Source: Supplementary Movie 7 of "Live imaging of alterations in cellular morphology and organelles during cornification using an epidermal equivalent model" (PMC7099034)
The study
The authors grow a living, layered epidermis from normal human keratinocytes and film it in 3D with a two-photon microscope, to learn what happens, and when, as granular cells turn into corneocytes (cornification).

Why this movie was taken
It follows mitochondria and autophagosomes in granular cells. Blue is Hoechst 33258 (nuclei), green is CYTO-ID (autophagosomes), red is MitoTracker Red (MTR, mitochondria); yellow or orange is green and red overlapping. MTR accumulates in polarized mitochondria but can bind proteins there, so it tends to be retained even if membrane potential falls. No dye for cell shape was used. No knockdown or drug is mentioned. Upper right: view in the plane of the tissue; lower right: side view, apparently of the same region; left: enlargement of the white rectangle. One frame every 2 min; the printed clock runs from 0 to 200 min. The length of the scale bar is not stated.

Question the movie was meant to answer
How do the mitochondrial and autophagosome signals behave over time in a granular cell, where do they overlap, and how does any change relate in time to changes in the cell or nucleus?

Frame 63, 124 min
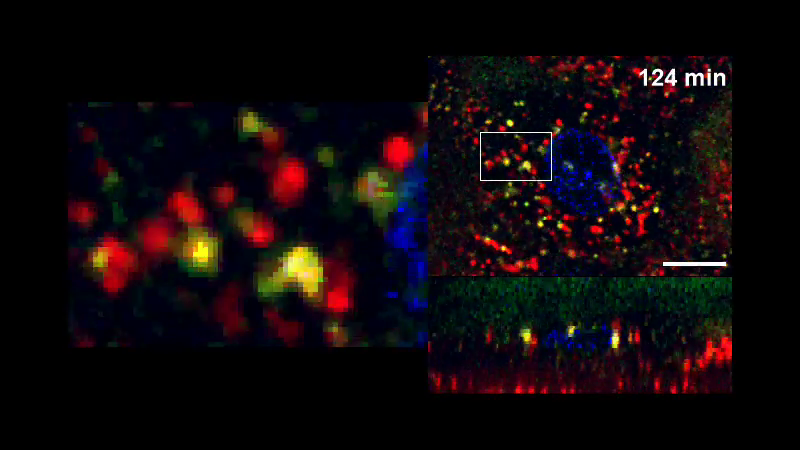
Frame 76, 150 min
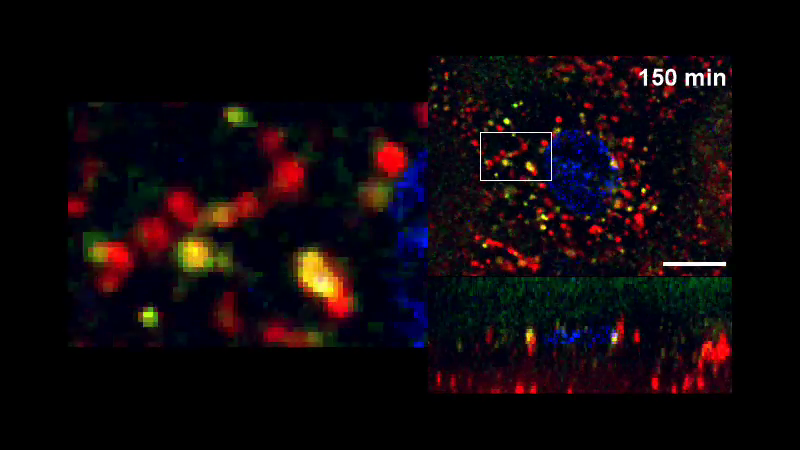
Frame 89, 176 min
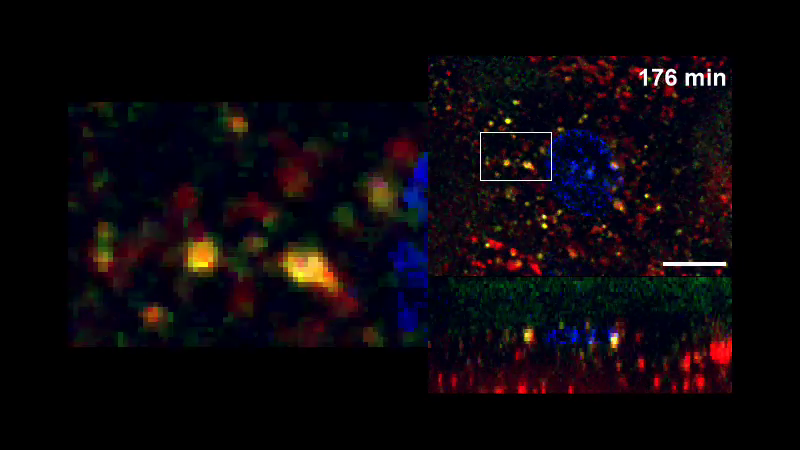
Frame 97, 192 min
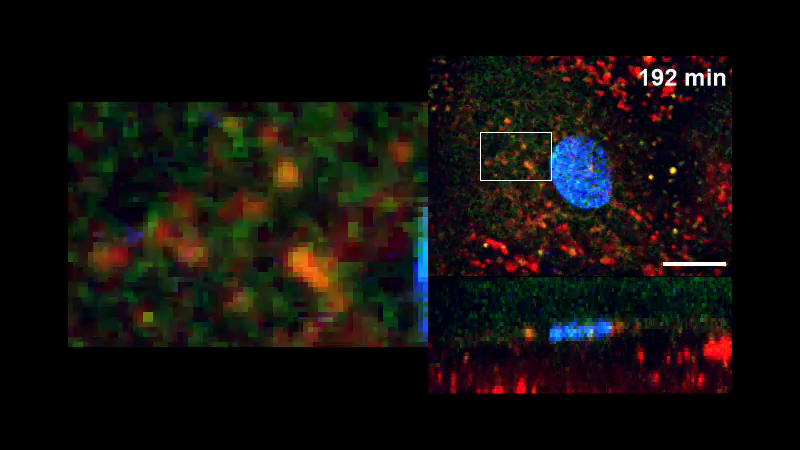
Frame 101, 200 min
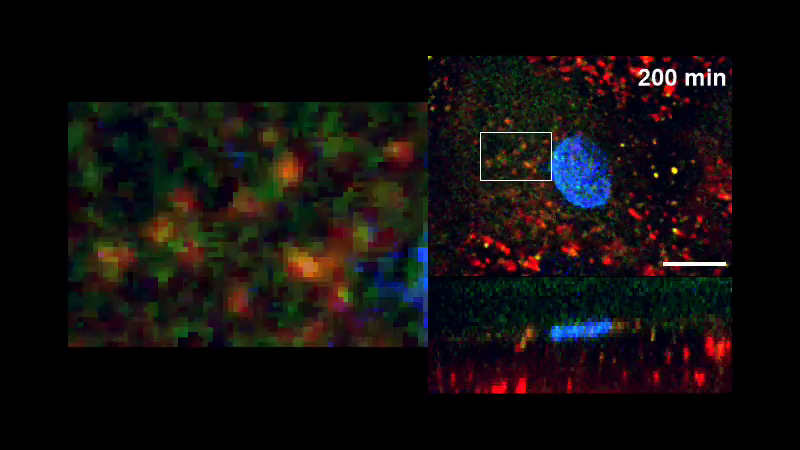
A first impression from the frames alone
Mitochondria across one granular cell lose MitoTracker nearly together within a few minutes, before overt nuclear change and without visible CYTO-ID coats. Seen: mitochondria are bright at 164-170 min, strongly dimmed by 176 min and still dim at 182 min, roughly in place. The notes measured about half the signal gone at 174 min and more than four-fifths at 176 min on both flanks. Autophagic bodies stay bright, and rod-like mitochondria of neighbouring cells stay bright to 200 min. Established: this dye is partly protein-bound, so simple depolarization may not release it. Inference: a cell-wide switch such as acidification, calcium overload, permeability transition or proteolysis acts on the mitochondria, rather than organelle-by-organelle capture. Mitophagy completed earlier may still contribute.

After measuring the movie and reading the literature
One dying skin cell's mitochondria dim together
In one skin cell about to become a dead surface cell, 40 of 41 measured mitochondrial spots outside autophagic bodies lost dye within about six minutes, just before the nucleus changed; the authors already report this and explain it as loss of mitochondrial voltage.

What limits this first: one MTR cell was measured, nothing here reads voltage, pH or calcium, and the lead of dye loss over nuclear change was not reproduced in Movie 6, where the nuclear outline sharpens in the same frame as the loss.

In the last half hour of Movie 7 a granular cell turns into a corneocyte. Its mitochondria outside autophagic bodies dim in place. Of 41 red-only spots picked before the event, 40 fell below 0.8 of baseline and 34 below 0.5, against 6 and 0 of 22 CYTO-ID bodies and 1 and 0 of 23 neighbouring mitochondria. The median was 0.95 at 170 min, 0.66 at 174 and 0.42 at 176, a loss of about two-thirds, not four-fifths. The same selection at earlier times gave at most 2 of 40 below 0.5. Half-loss times centre on 173.6 min with an SD of 1.2 min, or 2.2 with a wider search in which 3 of 41 dim early. A vertical search in the side view does not recover the lost signal, though 4 of 17 deep spots also dimmed. Fading spots gain no green, which speaks against acute capture. Nuclear rim brightening starts at 180 min. The bodies' own green falls to 0.68 by 182 min.

Movies 6 and 8 show the same abrupt fall in one cell each: TMRE to 0.29 in one frame (88 of 106 spots below 0.5), MBG to 0.56 and then 0.38 (28 of 51 below 0.5). Sparing is less clean in Movie 6: 5 of 19 bodies and 17 of 80 neighbour-region spots also fell below 0.5.

A cell-wide change rather than organelle-by-organelle capture is supported. The premise that simple depolarization may not release MTR fails: after antimycin and oligomycin it was only slightly visible at 5 min (Supplementary Fig. 7). Depolarization is therefore a sufficient explanation, inferred rather than measured; calcium, pH or permeability transition may lie upstream.

The source paper reports the event, with this movie and these times in Fig. 4b (32 cells), nine mitochondria falling together in Fig. 4e, and depolarization at the start of shape and nuclear change in Fig. 6. Only per-spot timing and a neighbour count in one cell are added. The finding is real and already explained in print, so I score it low.

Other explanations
1. Calcium overload, acidification or permeability transition upstream of depolarization. For: mouse granular cells show about 60 min of high calcium, then rapid acidification (PMC10744242); the nucleus changes within 3 min of the end of the calcium signal (PMC5919969). Against: nothing here reads them. Compatible with the main explanation; cannot tell which.
2. Cell-wide non-voltage stripping of MTR (direct pH effect, proteolysis of bound protein). For: bound dye falls by two-thirds. Against: non-covalent TMRE behaves alike, and depolarization alone strips MTR. About 9%.
3. Organelle-by-organelle mitophagy at that moment. Against: half-loss SD 1.2-2.2 min and no green gain. For: 3 of 41 spots dim early. About 3%; earlier mitophagy is separate.
4. Focus or height shift, gain, bleaching. For: the centroid shift, 4 of 17 deep spots dimming, and a slightly moving section. Against: losses persist in a vertical search, bodies and neighbours hold. About 3%.
5. Photo- or dye toxicity causing the event. Against: neighbours under the same light are spared; authors report 32 MTR, 17 TMRE and 19 MBG cells. No unlabelled control. About 3%.

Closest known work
Nearest: PMC7099034 (opened), the source itself: same movie, event, times and contrast with CYTO-ID bodies. Left as new: only the per-spot MTR timing and neighbour count, in one cell.
PMC10744242 (opened, passages): corneoptosis review; calcium then acidification in mouse granular cells; cites the source for mitochondrial fragmentation before death; no MTR timing in passages read.
PMC5919969 (opened, passages): calcium rise and fall, nuclear change within 3 min; no mitochondrial readout in passages read.
PMC10917768 (opened, passages): limits of MitoTracker Red as a tracer; nothing on depolarization in passages returned.
PMC8909909 (opened by keyword, no passage matched; abstract opening): BNIP3L mitophagy in reconstructed epidermis, apparently slow clearance rather than abrupt loss.

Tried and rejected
Regression to the mean (four null windows); height shift (vertical search); lateral drift; gain or bleaching (neighbours); a wave slower than a few minutes (no spatial trend; faster waves untestable at 2 min); acute mitophagy (no green gain). Raw maxima after 186 min rise with diffuse background but background-subtracted signal stays 0.29-0.36, so no recovery. Movie 6 test of whether loss leads the nucleus: ring and core blue values change too little to date it (rim 11.8 at 14 min, 14.2 at 16, 7.1 at 26; Hoechst jump at 32 min), and by eye the outline sharpens in the same 16-min frame. The early lead is therefore not replicated.

